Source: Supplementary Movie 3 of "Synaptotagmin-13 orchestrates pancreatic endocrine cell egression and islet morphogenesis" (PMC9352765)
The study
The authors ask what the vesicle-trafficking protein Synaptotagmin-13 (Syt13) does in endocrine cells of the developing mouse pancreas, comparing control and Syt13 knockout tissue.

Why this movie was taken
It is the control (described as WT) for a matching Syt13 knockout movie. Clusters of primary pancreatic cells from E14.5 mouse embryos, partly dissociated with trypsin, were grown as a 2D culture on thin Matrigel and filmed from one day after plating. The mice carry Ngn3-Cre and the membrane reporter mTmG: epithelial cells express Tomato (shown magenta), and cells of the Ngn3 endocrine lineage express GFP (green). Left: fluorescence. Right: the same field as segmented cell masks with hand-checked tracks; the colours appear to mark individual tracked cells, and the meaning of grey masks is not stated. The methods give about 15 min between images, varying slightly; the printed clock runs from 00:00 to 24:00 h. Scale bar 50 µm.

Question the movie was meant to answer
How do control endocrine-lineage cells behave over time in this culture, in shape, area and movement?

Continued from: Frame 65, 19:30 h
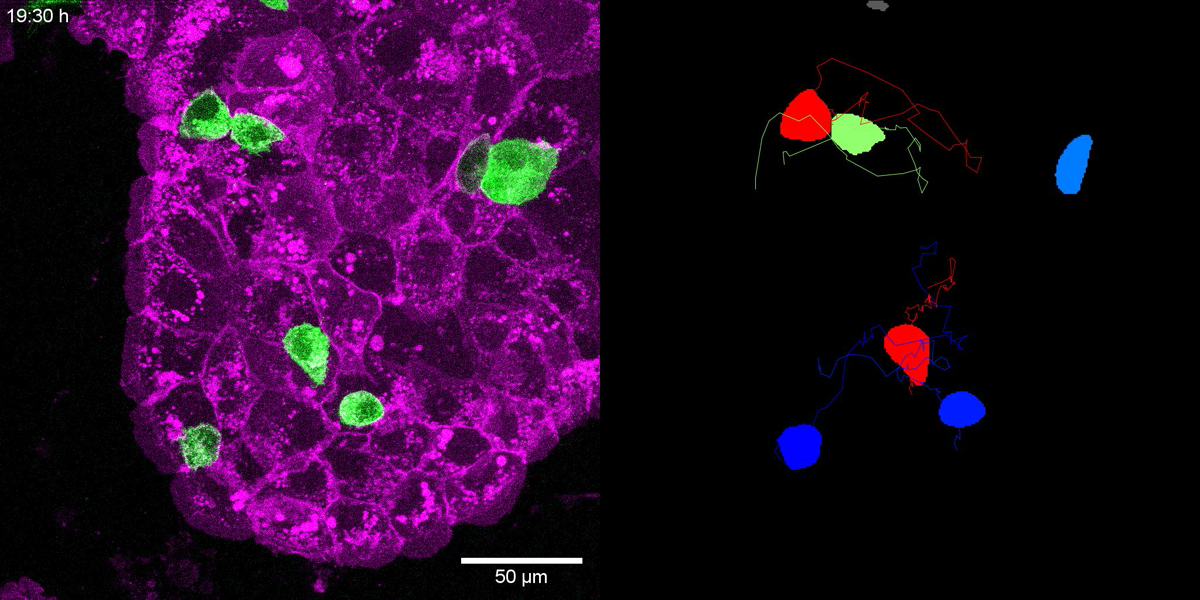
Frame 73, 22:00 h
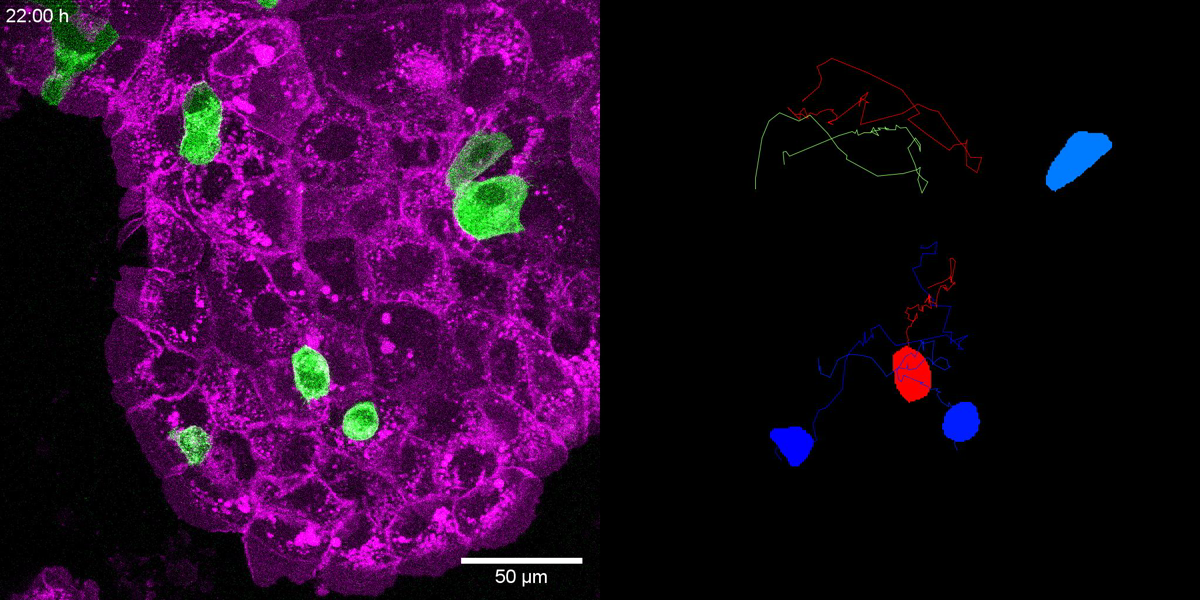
The dim neighbour of the large inner cell now behaves as a genuine lineage cell. It lengthens and its total GFP rises more than twofold while its GFP-to-Tomato ratio climbs by about half, as expected when a recombined cell makes GFP without replacing its Tomato; an improving focus alone would not shift that ratio. It keeps its own border while the large cell swings from beside it to beneath it, moving about 20 µm.

The wedge cell turns from a teardrop into a spindle by 20:30, trailing a fine thread from its rear at 20:15 that looks like a retraction fibre; its rear then draws in to leave an oval about 10 µm further on. Nearby epithelium drifts the same way by a similar but very uneven amount, so carriage may account for much of that distance, although the thread and rear withdrawal suggest it also completes a crawling step. The lower cell shifts about half as far the same way; the gap stays near 10 µm and no contact forms. The dual-reporter cell shrinks in projected area and becomes angular, staying near the rim.

The margin pair's neck re-broadens by 20:30 and the pair pivots until it lies along the margin, so that adhesion is durable though remodelling. From the adjoining tissue, another branched GFP cell arrives, its arm reaching the free edge as surrounding epithelium advances too.

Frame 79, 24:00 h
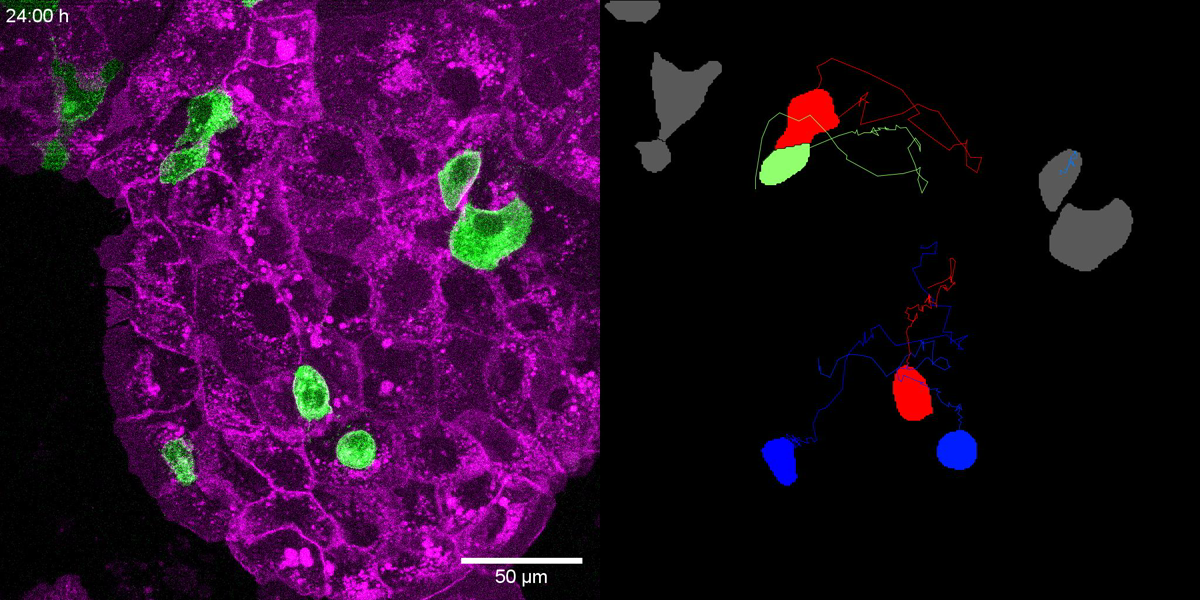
The paired lineage cells loosen their contacts as the sheet keeps spreading. The margin pair still meets across a broad interface at 22:45, then draws it into a neck by 23:15 and lengthens from about 36 to 48 µm by 24:00, one body reaching obliquely rimward. They stay joined, as in earlier cycles, probably by adhesion under tension. The dim cell's broad contact with the large inner cell shrinks to its pointed tip while epithelium occupies a deepening notch in the large cell. Its GFP looks brighter mainly because the cell compacts, its projected area falling by about a third while its total GFP levels off. Its membrane still carries both reporters, as expected soon after recombination.

The wedge, lower and dual-reporter cells shift about 8–12 µm outward with little change in spacing, and the epithelium around them moves nearly as far, so carriage explains most of this; only the dual-reporter cell clearly reshapes, narrowing. The neighbouring tissue advances over the free edge with its branched cell, whose far end now looks nearly detached, possibly a second cell.

Over the day, these control cells repeatedly protruded, retracted and exchanged partners, but no stable larger cluster formed.

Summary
Ngn3-Cre marks endocrine-lineage cells with membrane GFP inside a Tomato-positive epithelium. The sheet spreads on Matrigel and carries these cells, which also crawl and remodel their contacts themselves. By about 01:30 epithelium largely closed an indented edge and enclosed three lineage cells. Two margin cells touched at about 01:15–01:45, were held by a thread at 02:15 and built a broad junction by 03:30. They then stretched, pivoted and re-broadened it repeatedly, and were still joined at 24:00. Deeper in, the dual-reporter cell linked its old partner to a third cell by 05:30 and changed sides by 08:00. The wedge cell let go by 10:30, and the dual-reporter cell's last tether to the lower cell thinned from 13:00 and was gone by 14:00. The former trio then stayed apart, moving largely with the sheet, except when the wedge cell pushed toward the lower cell (18:30–19:30). A Tomato-outlined cell began to show GFP at about 16:00–16:45 and its total GFP rose about sixfold from 17:45 to 22:00. Traction, actomyosin contraction and cadherin turnover probably drive the movements, but none was labelled.

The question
The movie answers partly. Control lineage cells are dynamic, cycling between angular, spindle and rounded forms. Projected area varies: the dual-reporter cell spreads from about 180 to 380 µm² by 13:00 and returns to about 200 by 24:00; the lower cell falls from about 310–330 (00:00, 13:00) to about 210; the wedge cell stays near 250–290 from 05:00 on even when it rounds; the large inner cell stays large (about 600–750). Movement is intermittent, with the dual-reporter cell travelling about 20–30 µm in successive intervals (ending 05:30, 08:00, 12:30 and 14:30), with a slower stretch between 08:00 and 11:00 and little travel after 14:30. In the 12:30–14:30 burst the epithelium around it moved mostly about 4 µm. Much of the early drift and most of the last two hours are carriage by the sheet. Contacts can be transient (trio) or durable (margin pair). With only a handful of cells and masks that come and go, population averages and Syt13's role cannot be judged without the knockout.

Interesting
The dual-reporter cell was the clearest independent crawler. It may have recombined recently, so motility might peak soon after Ngn3 activation. Two things weaken this: the second recently labelled cell barely travelled, and the dual-reporter cell's Tomato-to-GFP ratio fell over the first 13 hours no faster than its partners' did. Confidence is low; a live Ngn3 reporter with tracks corrected for sheet motion would test it.

Lineage contacts differ in durability: the trio's contacts failed through narrow necks and a tether, while the margin pair's repeatedly recovered. In zebrafish, islet cells linked by fine connections draw together and broaden them (PMC5818004), so here the same kind of link ended both ways. Adhesion level, local tension or intruding epithelium could decide; blocking Rac1 in mouse beta cells raises contact E-cadherin and limits migration from ducts (PMC2628879). I am confident of the behaviour, not the cause; E-cadherin imaging, junction laser cuts and myosin inhibition would separate these.

The lower and dual-reporter cells became compact while the sheet's area in view roughly doubled, and I saw no lineage division. This could reflect lower matrix adhesion, higher cortical tension and cell-cycle exit, or cells rising above the sheet. Confidence is moderate for the shape change and low for the explanation; 3D volume imaging, integrin and phospho-myosin staining, and a cell-cycle reporter would test it.

